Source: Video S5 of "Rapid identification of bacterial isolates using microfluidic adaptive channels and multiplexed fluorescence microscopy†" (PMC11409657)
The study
The authors build a two-layer PDMS-on-glass chip in which a pressurised control layer squeezes a flow channel to form a narrow 'capture region'. Bacteria flowed through it are held there on a chitosan-coated glass surface, then imaged and tested by fluorescence microscopy.

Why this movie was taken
It shows a step after bacteria have been collected and imaged, in which alkaline lysis buffer (0.2 M NaOH, 1% SDS) is flowed through the device. The view is a single greyscale wide-field fluorescence panel, taken with a 100x objective; brighter means more fluorescence. The species and the source of fluorescence (natural autofluorescence or a stain such as Nile red) are not stated for this movie; the paper's capture work mostly used fixed E. coli and S. aureus. 298 frames; no clock is printed and the frame interval is not given. Scale bar 10 µm.

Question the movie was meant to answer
What happens to the bacteria on the chitosan-coated surface when alkaline lysis buffer is flowed through the chip?

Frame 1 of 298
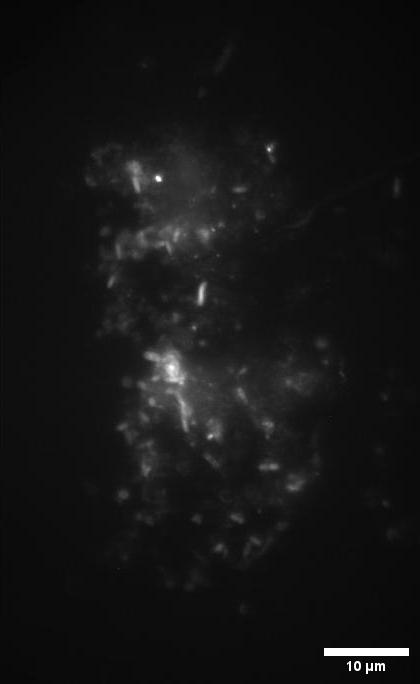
Bacteria have collected in the capture region as a patchy deposit, and many still have a cell's outline. The clearest are separate rods about 2-3 µm long and under 1 µm wide, a size and shape that fit E. coli, although the species is not stated. Others lie in clumps, the brightest below the middle of the deposit, where stacked cells and perhaps shed material add their fluorescence together. Hazy patches are probably cells above the focal plane, so the deposit seems to be more than one layer deep in places.

Chitosan's protonated amines attract the negatively charged bacterial surface, lipopolysaccharide in Gram-negatives and teichoic acids in Gram-positives, while the squeezed channel brings cells close to the glass. The lysis buffer attacks both the cell and its anchor. SDS dissolves membranes and unfolds proteins; NaOH denatures protein and DNA, and should also strip the charge from chitosan's amines, weakening the hold.

Lysis in place should make a rod fade or lose its outline where it sits, whereas detachment should carry it off whole. If these cells were fixed, crosslinked protein could keep their shape even after membrane lipid is extracted.

The sharp outlines suggest little lysis so far, but one frame cannot show whether buffer has arrived or how firmly cells are held.

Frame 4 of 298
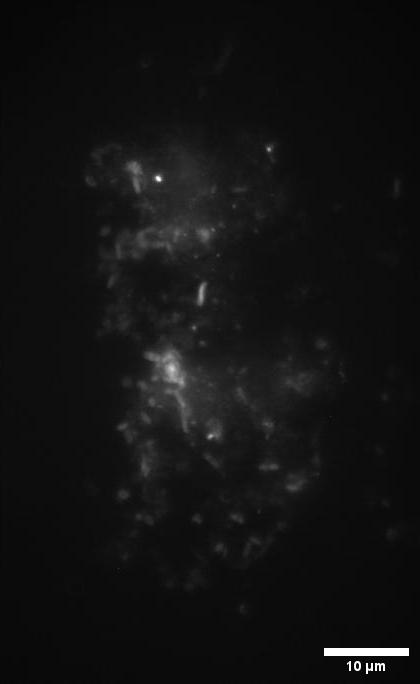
The bacteria stay where they were but lose fluorescence, so over these few frames the fluorescent material fades while the cells keep their hold. The isolated rod in the middle of the deposit keeps its length, angle and place but loses about a quarter of its signal. The dense clump, the lone rod at the far right and the long rod beyond the upper edge all lose a similar quarter to third without shifting. One short rod low in the deposit loses about two-fifths, while a compact bright speck in the upper deposit loses under a tenth.

Fading that starts at once and is so similar in single and stacked cells fits photobleaching at least as well as lysis. In two other movies from this study, which show bacteria being caught, cells also fade in place after they land. SDS extracting a membrane-bound dye, or alkali altering the fluorophore, could still contribute here, and the steadier speck may hold a different or denser fluorophore. No rod visibly bursts or swells.

One faint, curved strand beside the deposit is gone by the second frame, faster than its neighbours fade. It was probably loosely held or drifting material carried off by flow, though it could have left focus.

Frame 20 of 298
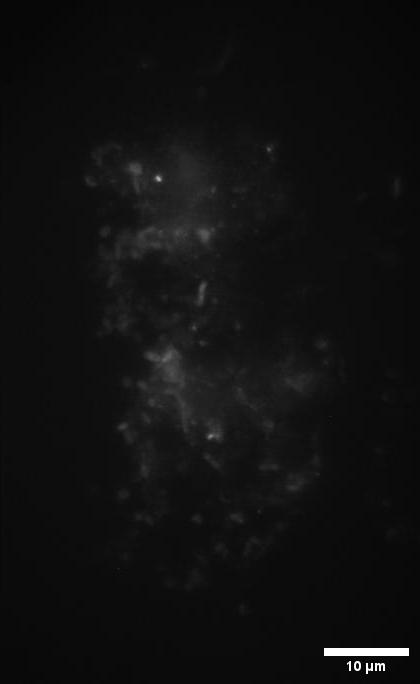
The deposit keeps losing fluorescence without visibly losing its cells, and the loss is decelerating: most comes by about frame 9, then the signal declines more slowly. The isolated rod is down to about a third of its starting signal but keeps its length, angle and place, and the fainter rods around it also fade where they sit. Adhesion to the chitosan, or to neighbouring cells, is still holding.

The dense clump fades much as the single rod does, its core to about a third and its margin to about two-fifths of their starting signal. Stacked and single cells therefore lose fluorescence in nearly the same proportion, which suggests one shared process rather than selective loss from the stack. As the glow over the clump falls, the short rods on its upper side become easier to pick out.

The decline is not quite smooth: near frames 7 and 14 the field brightens slightly in one or two frames, empty glass included. That is probably diffuse fluorescent material above the focal plane, or a small illumination change, not recovery of the cells.

A fast, then slow decline fits photobleaching of a mixed fluorophore population, but SDS extracting an accessible dye pool would look similar. No rod bursts or sheds a spreading cloud, so lysis is not yet demonstrated.

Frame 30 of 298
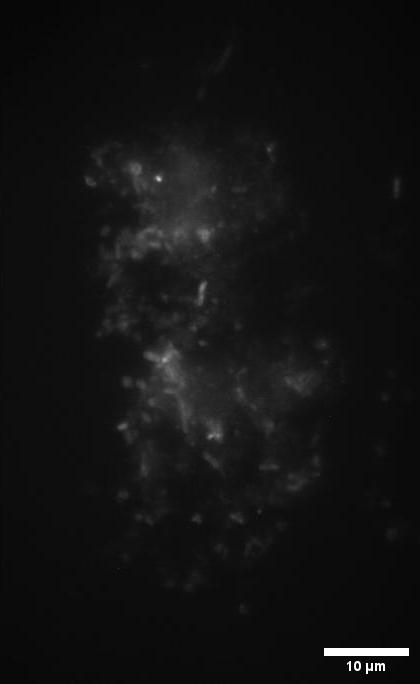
The retained bacteria now brighten, reversing the earlier fade. The signal is nearly flat to frame 23, then steps up at frame 24 and climbs through frame 30. The step lifts the empty glass as well, so part of it is probably diffuse fluorescence in the fluid or a field-wide change. The climb afterwards belongs to the cells: the glass stays level while the isolated rod ends about two-thirds brighter than at frame 23, and the far-right rod about doubles, back to its starting brightness. None of them shifts, so these cells were still attached, only dim.

Photobleaching cannot produce this rise, although it may still explain the earlier loss. Stronger illumination is unlikely, because the compact bright speck in the upper deposit and the glass barely change while rods nearly double, and the rods' size changes too little for refocusing to be the main cause. Lysis buffer has probably reached the cells: alkali could shift a pH-sensitive fluorophore to a brighter form, or SDS could loosen envelopes and move dye into brighter, less quenched surroundings.

A point in the clump's upper part flares to a peak at frames 27-29, perhaps from local dye release or passing material. Rods keep their outlines, so a chemical response is plausible but rupture is not shown.

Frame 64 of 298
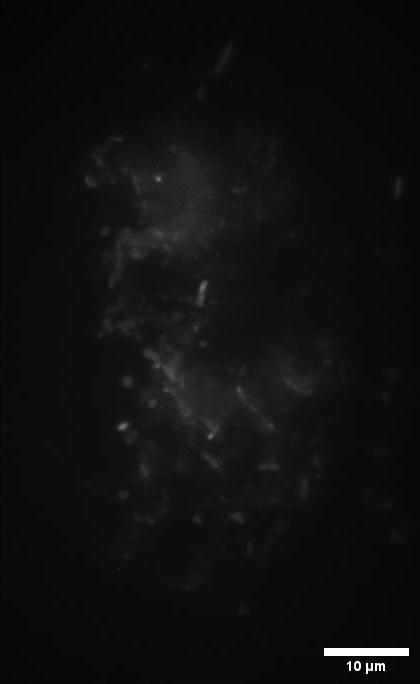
The deposit is now thinning selectively, the first good sign that it is coming apart rather than merely dimming. The brightening first continues to about frames 38-41, with another field-wide step at frame 38, and carries some separate cells, such as the far-right rod and the short bright body at the lower left, well above their brightness at the start. From then on the clumps and the haze over them fade through frame 64. The bright body at the end of the upper band fades steadily from frame 38 and has nearly gone by frame 58, and the crossed rods on top of the dense clump lose their form. From the peak the clump loses about half its signal, the isolated rod only about a quarter while keeping its outline, so bleaching or weaker illumination alone cannot easily explain the loss.

Some material also moves: at the lower right edge, a rod-shaped body appears near frame 47 and is absent by frame 53, while nearby cells are rearranged.

Probably SDS and alkali are dissolving the material binding stacked cells, so upper layers lyse or wash away while cells directly on chitosan hold longer. The gradual fading of the upper body looks more like extraction or dissolution than sudden release, but no burst is caught.

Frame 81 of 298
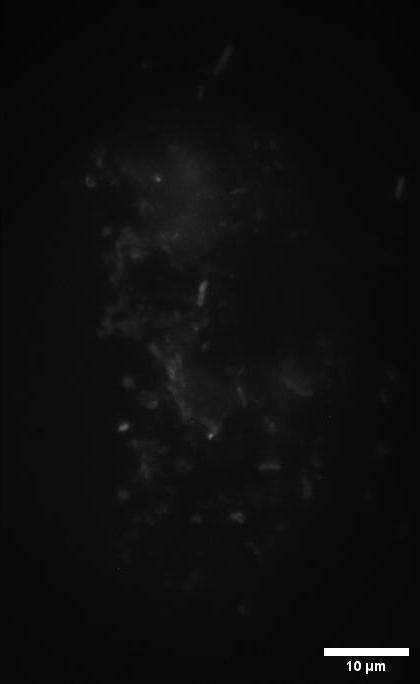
The deposit is now losing individual bacteria abruptly, on top of the slow fading of the clumps and haze. The rod just below the dense clump is still distinct at frame 75 and gone by frame 78, with no gradual dimming or spreading cloud. That favours detachment of a whole cell, although lysis between frames is possible. The oblique strand beside the clump loses its middle stretch between frames 73 and 75, leaving a short rod at one end and a faint spot at the other, so it was probably several cells or cell remnants joined end to end.

Some cells loosen without leaving: the lone rod at the far right tilts slightly, and a faint rod near the deposit's lower end swings to a new angle. Both look partly tethered, as expected if alkali is removing chitosan's charge and contacts fail one by one.

The isolated central rod stays fixed and dims only slightly, so adhesion, or resistance to lysis, varies greatly from cell to cell.

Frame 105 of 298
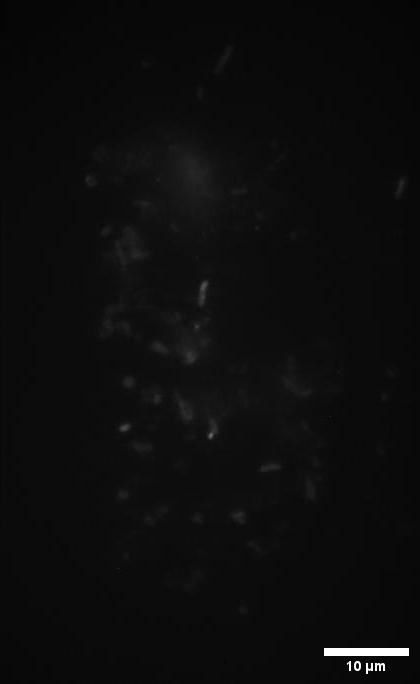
The dense clump now breaks apart as a joined mass rather than cell by cell. Its upper part shifts toward the isolated rod by frame 93. By frame 97 the middle has parted, leaving a hazy upper remnant displaced toward that rod and a lower piece that turns by frame 105. The bright spot at the clump's lower tip stays put, so it probably marks an anchor.

Such movement suggests cells linked by deformable material, perhaps shed envelope, denatured protein or DNA released by alkali and SDS, that stretched under flow and then failed. Elastic recoil and drag could both move the upper remnant, and the flow direction is unknown.

Cohesion is failing elsewhere too: patches at the left edge shrink into separate bodies, and one below the clump reshapes by frame 93, then largely disappears. The compact upper speck fades after frame 93.

The isolated and far-right rods keep their outlines, so lysis of individual intact-looking cells remains unproven.

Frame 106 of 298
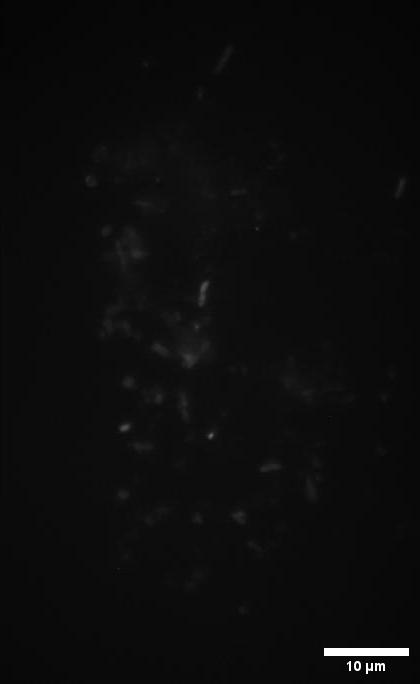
A sizeable piece of fluorescent material leaves from above the deposit in a single frame step, while the attached bacteria beneath barely respond. Most of the broad haze over the upper deposit at frame 105 is gone at frame 106, yet the faint rods and ring-shaped body around it keep their places. Its blur and abrupt loss fit a detached aggregate carried by flow well above the focal plane; bleaching would not act so locally. A dispersing cloud of lysate is possible, but its origin is unknown.

A second loss happens in the same step: the haze beside the broken clump also clears, the short rod within it is gone, and the curved patch beyond smears out toward the far-right rod's side. Simultaneous release at two places suggests a surge of flow, or one linked mass pulling free, and the smear hints that flow runs that way.

The broken clump also keeps shedding. The short body attached to the bright spot at its lower tip disappears, but the spot stays, which strengthens the idea of an anchor there. The elongated piece beside it narrows and turns more upright, and the upper remnant changes shape, so both probably remain flexible and partly tethered in the flow.

The isolated and far-right rods are essentially unchanged: loosely joined material is still going before surface-bound cells.

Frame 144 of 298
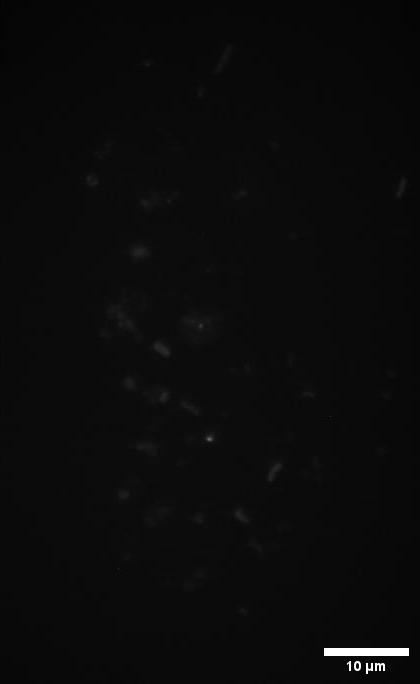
The most persistent central rod now detaches, so even surface-bound bacteria are losing their hold. It tilts a few degrees from about frame 114, jumps about 1 µm at frame 120, then keeps its outline through frame 128. It is dim and half gone in place at frame 129 and absent soon after. Loosening before the loss, with little fading, points to removal of a whole cell by flow rather than lysis in place; the half-bright frame is probably a cell leaving during the exposure. At the time of the jump the rod in the lower right of the deposit also pivots by more than 20°, so a brief rise in drag probably reached both.

The clump remnant fails similarly. Between frames 125 and 128 its mass swings sideways around a bright point that stays put, its far lobe then pulls away and is lost at frame 135, and only a faint halo surrounds the point. It was probably a soft mass of cell material on one tether, which then tore. In the same step the left patch shrinks to one rounded spot.

The bright short body at the lower left is partly gone at frame 133 and absent at 134. The far-right rod still holds, so attachment is failing contact by contact, probably as alkali and SDS weaken chitosan and cell-surface bonds.

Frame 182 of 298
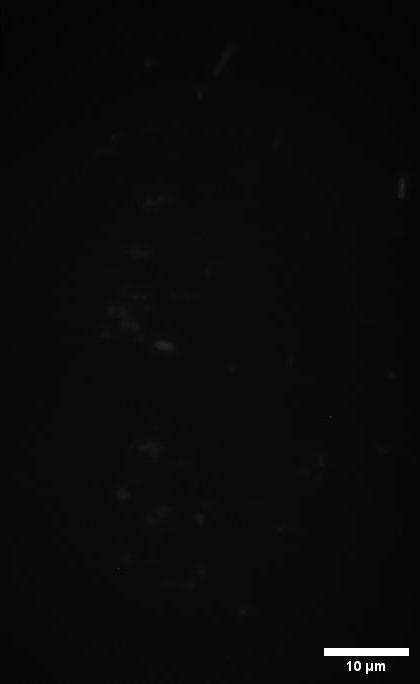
The bacteria now let go in a burst. A first group of losses comes at frames 150-151, when the ring-shaped body and most of the rounded left spot go. Then, in the single step from frame 152 to 153, most of the remaining distinct cells in the middle of the deposit vanish, including the lower-right rod, which had pivoted upright. Another low rod mostly follows at frame 156. In that same main step the clump's haloed remnant stretches toward the far-right rod's side, the short bright body begins swinging toward horizontal, and a faint broad glow crosses the field. Losses and deflections in one frame point to a flow surge acting on many weakened contacts. Abrupt loss without prior fading again favours whole-cell detachment, though lysis between frames remains possible.

The remnant's bright point slips about 1 µm the same way by frame 156, and both are gone at frame 160. The earlier "fixed" anchor was thus only temporary, and flow probably runs that way.

The brightest spot below behaves like another tethered body: it jumps more than 1 µm at frame 146, keeps a steady signal through frame 168, is half as bright at 169 and gone at 170. That is abrupt release, not slow fading in place.

Little leaves afterwards, but the far-right rod turns about 12° between frames 176 and 182, so its hold is loosening. Faint, irregular patches remain, probably cell remnants or strongly bound cells.

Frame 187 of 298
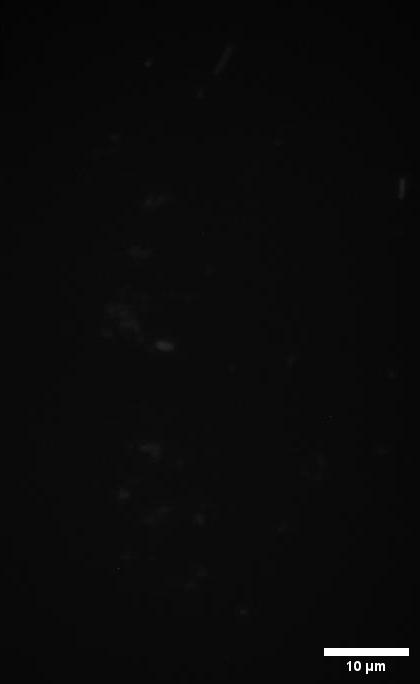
The deposit did not visibly change over these five frames: no cell leaves, pivots or bursts, and small brightness differences are no larger than the flicker between neighbouring frames. The short bright body, the far-right rod and the long rod beyond the upper edge keep their places and angles, as do the faint patches between them.

This quiet spell supports the idea that the earlier burst removed most of the weakly held cells, leaving a resistant residue. The remaining rods probably have more or stronger contacts with the surface, or lie where drag is weaker; a pause in flow would look the same. The patches have no clear cell outline and do not sway, so they may be flattened envelope or denatured protein stuck to the chitosan, although dim, out-of-focus cells remain possible. The rods' retained outlines show that they have not fallen apart, but not that their membranes are intact, especially if the cells were fixed.

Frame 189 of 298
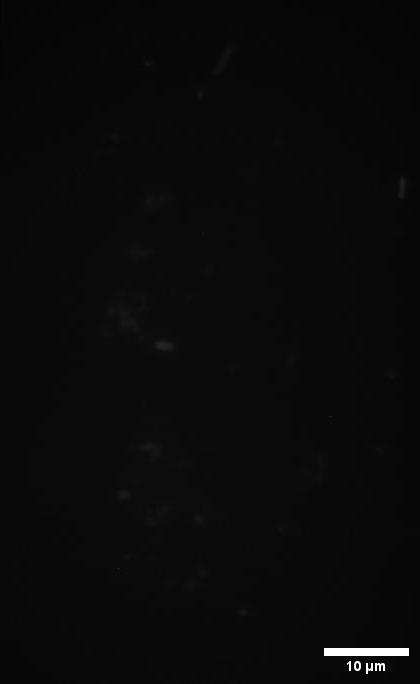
The remaining bacteria and cell material did not visibly change over these two frames: the short bright body, the far-right rod and the long rod beyond the upper edge keep their places, angles and outlines, and none of the faint patches departs. Small differences in the patches' texture are no larger than frame-to-frame flicker, so they are not evidence of further dissolution.

A broad, faint glow does spread over the upper half of the deposit at frame 188 and is gone at 189. It is diffuse and uneven, so it is probably fluorescent material passing far above the focal plane, though a brief lighting change cannot be fully excluded. If so, fluid is still moving, and the residue stays because it is held more firmly than the cells lost in the earlier burst, not because flow has stopped. Any continuing extraction of lipid or protein by SDS and alkali is either too slow to register over two frames or does not alter the remaining fluorescence.

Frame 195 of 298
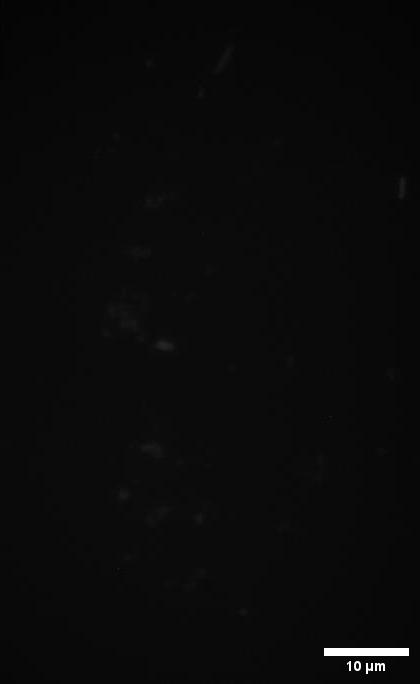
The residue did not visibly change over these six frames. The short bright body, the far-right rod and the long rod beyond the upper edge keep their places, angles and outlines, and the faint patches beside and below the short body stay where they were; shifts in their texture come and go between neighbouring frames.

The quiet spell now spans frames 182 to 195, longer than the burst that emptied the middle of the deposit, so loss is no longer continuing at that pace. That fits a mixed population in which the weakly held cells have gone and those left have stronger or more numerous contacts, although slowed flow would look the same. The steady signal of the rods also suggests that whatever fluorophore SDS and alkali could readily extract or alter has already responded, leaving a more tightly bound or crosslinked fraction. That is a guess, and it does not show that the membranes survive.

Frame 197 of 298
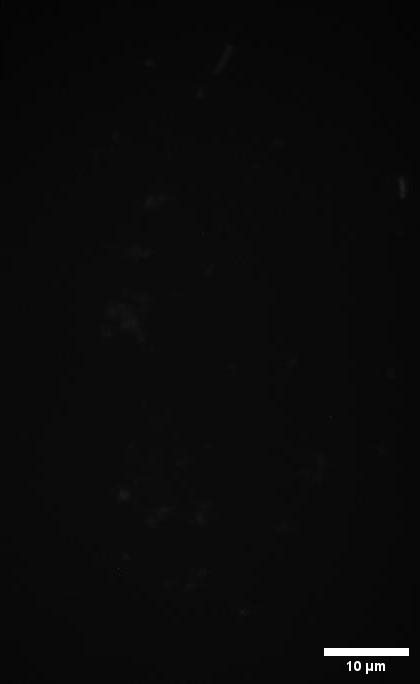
The quiet spell ends: two members of the supposedly resistant residue let go almost together. The short bright body and an elongated faint patch about 12 µm below it both dim in place at frame 196 and are gone at frame 197, while the irregular patch beside the short body and the rounded spot near the lower one stay.

In the same frame, 196, the far-right rod turns about 8° and a broad, defocused glow covers most of the deposit, then clears by 197. The glow holds far more light than the two lost bodies did, so it cannot be just their spilled contents. It is probably a larger piece of fluorescent material carried past above the focal plane, during a surge that also pulled on contacts already weakened by alkali and SDS. The half-bright intermediate fits bodies leaving partway through the exposure, although very fast lysis is not excluded.

The short body's long survival therefore reflected delayed failure rather than permanent adhesion, and at least one faint patch was removable, not firmly stuck to the chitosan.

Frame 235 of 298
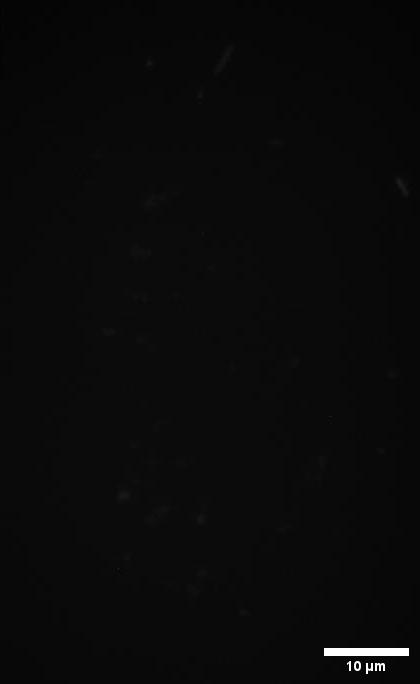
The residue is still coming apart, now by losing its largest piece: the irregular patch beside the former short body holds its shape and signal through frame 220, is about half as bright at 221 and gone by 222. It leaves a few faint spots near its former edges, which then stay put through frame 235. A faint diffuse glow lies over the field at frame 221 only, as in the preceding release. Loss after little prior fading favours a cohesive mass, probably denatured protein and envelope material, peeling off where SDS and alkali had weakened its contacts. The glow may be the piece itself lifting out of focus or other material carried past. The spots could be more tightly bound fragments, or remnants it had partly masked. Rapid dissolution remains possible.

The far-right rod turns roughly 25° about a nearly fixed centre, slowly at first and about half of it in the last two frames, yet keeps its outline. It is probably down to a small contact area that lets flow twist it, so it is weakening without yet releasing. The long rod beyond the upper edge and the two patches above the lost one hardly change, so attachment strength still varies from site to site.

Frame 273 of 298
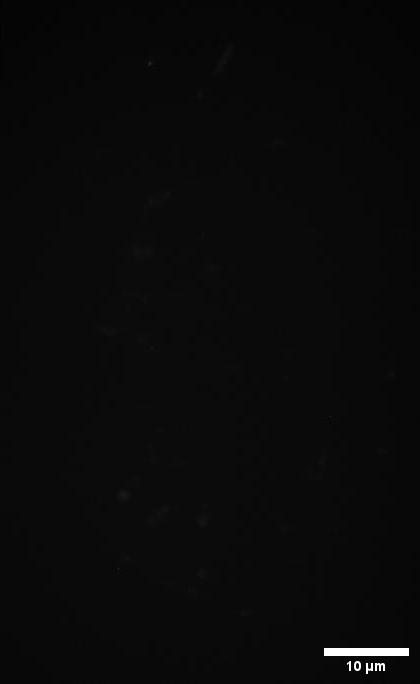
The far-right rod, one of the last two clear rods, has now let go: after its long, irregular pivoting it turns a few degrees more, is still outlined at frame 237, nearly gone at 238 and absent at 239. This supports the earlier reading that it was down to a small contact area. Repeated twisting probably worked on a bond that alkali and SDS had already weakened, until it failed. Keeping its outline and brightness until the frame before the loss favours a whole cell carried off by flow, although the departure is not seen and rapid lysis remains possible.

Little else leaves. One faint patch between the middle of the deposit and the rod's former side persists through about frame 267 and is no longer distinguishable by frame 273, close to the detection limit, while the faint spot directly below the rod's former place stays. The long rod beyond the upper edge and most patches hold their positions but dim slightly, which fits photobleaching or slow extraction. The long rod has never visibly pivoted, so it probably adheres along much of its length, or lies in weaker flow. Its survival does not show an intact membrane.

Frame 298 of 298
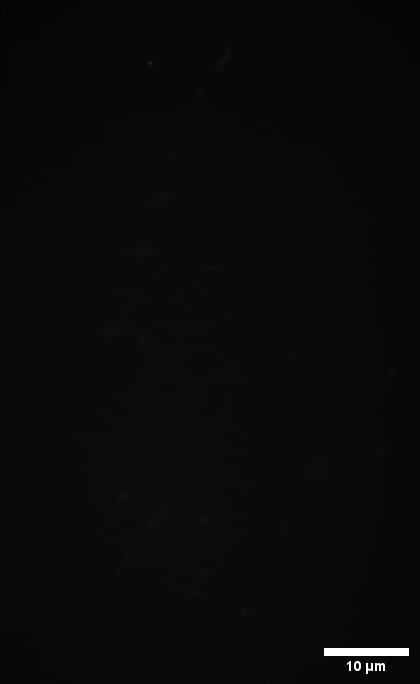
The residue ends the movie fading slowly in place, with no clear departure, pivot or burst over these 25 frames. The long rod beyond the upper edge keeps its position and angle but is fainter. The rounded spot in the lower deposit also dims gradually where it sits, and most other patches stay put close to background. Such shared, gradual loss fits photobleaching or slow extraction of fluorophore by SDS and alkali better than detachment, which earlier removed cells abruptly.

Over the whole movie, lysis buffer is followed by near-complete clearing of the chitosan surface: stacked, loosely joined material went first, then single cells as their contacts failed. Pivoting and sliding before several losses favour release of whole cells, probably as chitosan lost charge and binding material dissolved. Lysis in place remains unproven, since dim remnants could be envelope, protein or intact but bleached cells, and cells that left could have lysed downstream.

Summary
Bacteria, including E. coli-like rods, begin as a patchy, partly stacked deposit held by chitosan's positive charge and by contacts between cells. SDS dissolves membranes and unfolds proteins; NaOH denatures cell material and should strip chitosan's charge.

The retained cells first dim in place (frames 1-23), single and stacked cells in similar proportion, perhaps by photobleaching. They then brighten (about 24-41), some beyond their starting level, which probably marks buffer reaching them. Stacked material thins by frame 64, and the dense clump shifts, stretches and parts between frames 81 and 105. Two patches of out-of-focus material clear together at 106. Surface-bound cells then fail: the central rod jumps about 1 µm at frame 120 and leaves at about 129. Most remaining distinct cells go at frames 150-156, the largest group in the single step 152-153. After a quiet spell (170-195), the residue keeps losing pieces, at 196-197, at 221-222 (the largest patch) and at 238-239 (the far-right rod). By frame 298 one faint long rod and dim patches remain. Frame interval is unknown, so rates cannot be given in seconds.

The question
The movie answers this partly. It shows clearly that the bacteria are almost entirely cleared from the chitosan surface while lysis buffer is flowed: compare frames 1, 64, 144, 195 and 298. Loosely joined, stacked material goes first, then single cells.

It does not show clearly how they go. Tilting, jumping or sliding before loss (central rod, frames 114-129; bright tip spot, 146-170; far-right rod, 176-239) favours whole-cell detachment, and losses at separate sites in the same frame, with other bodies deflected (152-153, 196), suggest surges of flow. Clump thinning (41-64) and slow fading could include dissolution. No cell is seen to burst. Broad one-frame glows accompany the losses at 153, 196 and 221; at 196 the glow far exceeds the lost bodies' signal, and a similar glow at 188 passes without any loss, so passing out-of-focus material is more likely than lysate from those bodies. Bleaching contributes an unknown share of the dimming: in two other movies of this study captured cells also fade in place. Without a buffer-free flow control, chemistry cannot be separated from drag.

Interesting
First, retained cells brighten from frame 24 after dimming. Small field-wide steps at frames 24 and 38 also lift the empty glass, but between them the far-right rod about doubles while the glass and a bright speck do not, so a lamp change is not enough. Alkali may shift a pH-sensitive fluorophore, or SDS may move dye into a less quenched environment. The rise is clear, its cause uncertain. Flowing NaOH and SDS separately, with a reference bead in view, would test this.

Second, the clump stretches, swings on a bright point and tears (frames 81-160), as a soft, cohesive mass would. Released DNA or denatured envelope could link the cells. I am fairly sure of the cohesion, unsure of the material. A DNA stain that works in alkali and SDS, or DNase treatment before lysis, would help identify it.

Third, neighbouring cells differ greatly in survival, and some pivot long before release. Contact number or area may set lifetime, with moderate confidence because local drag could also differ. Tracking many cells at controlled flow, with and without fixation and on different chitosan densities, would separate these, and a membrane-integrity dye before buffer would show which cells started intact.

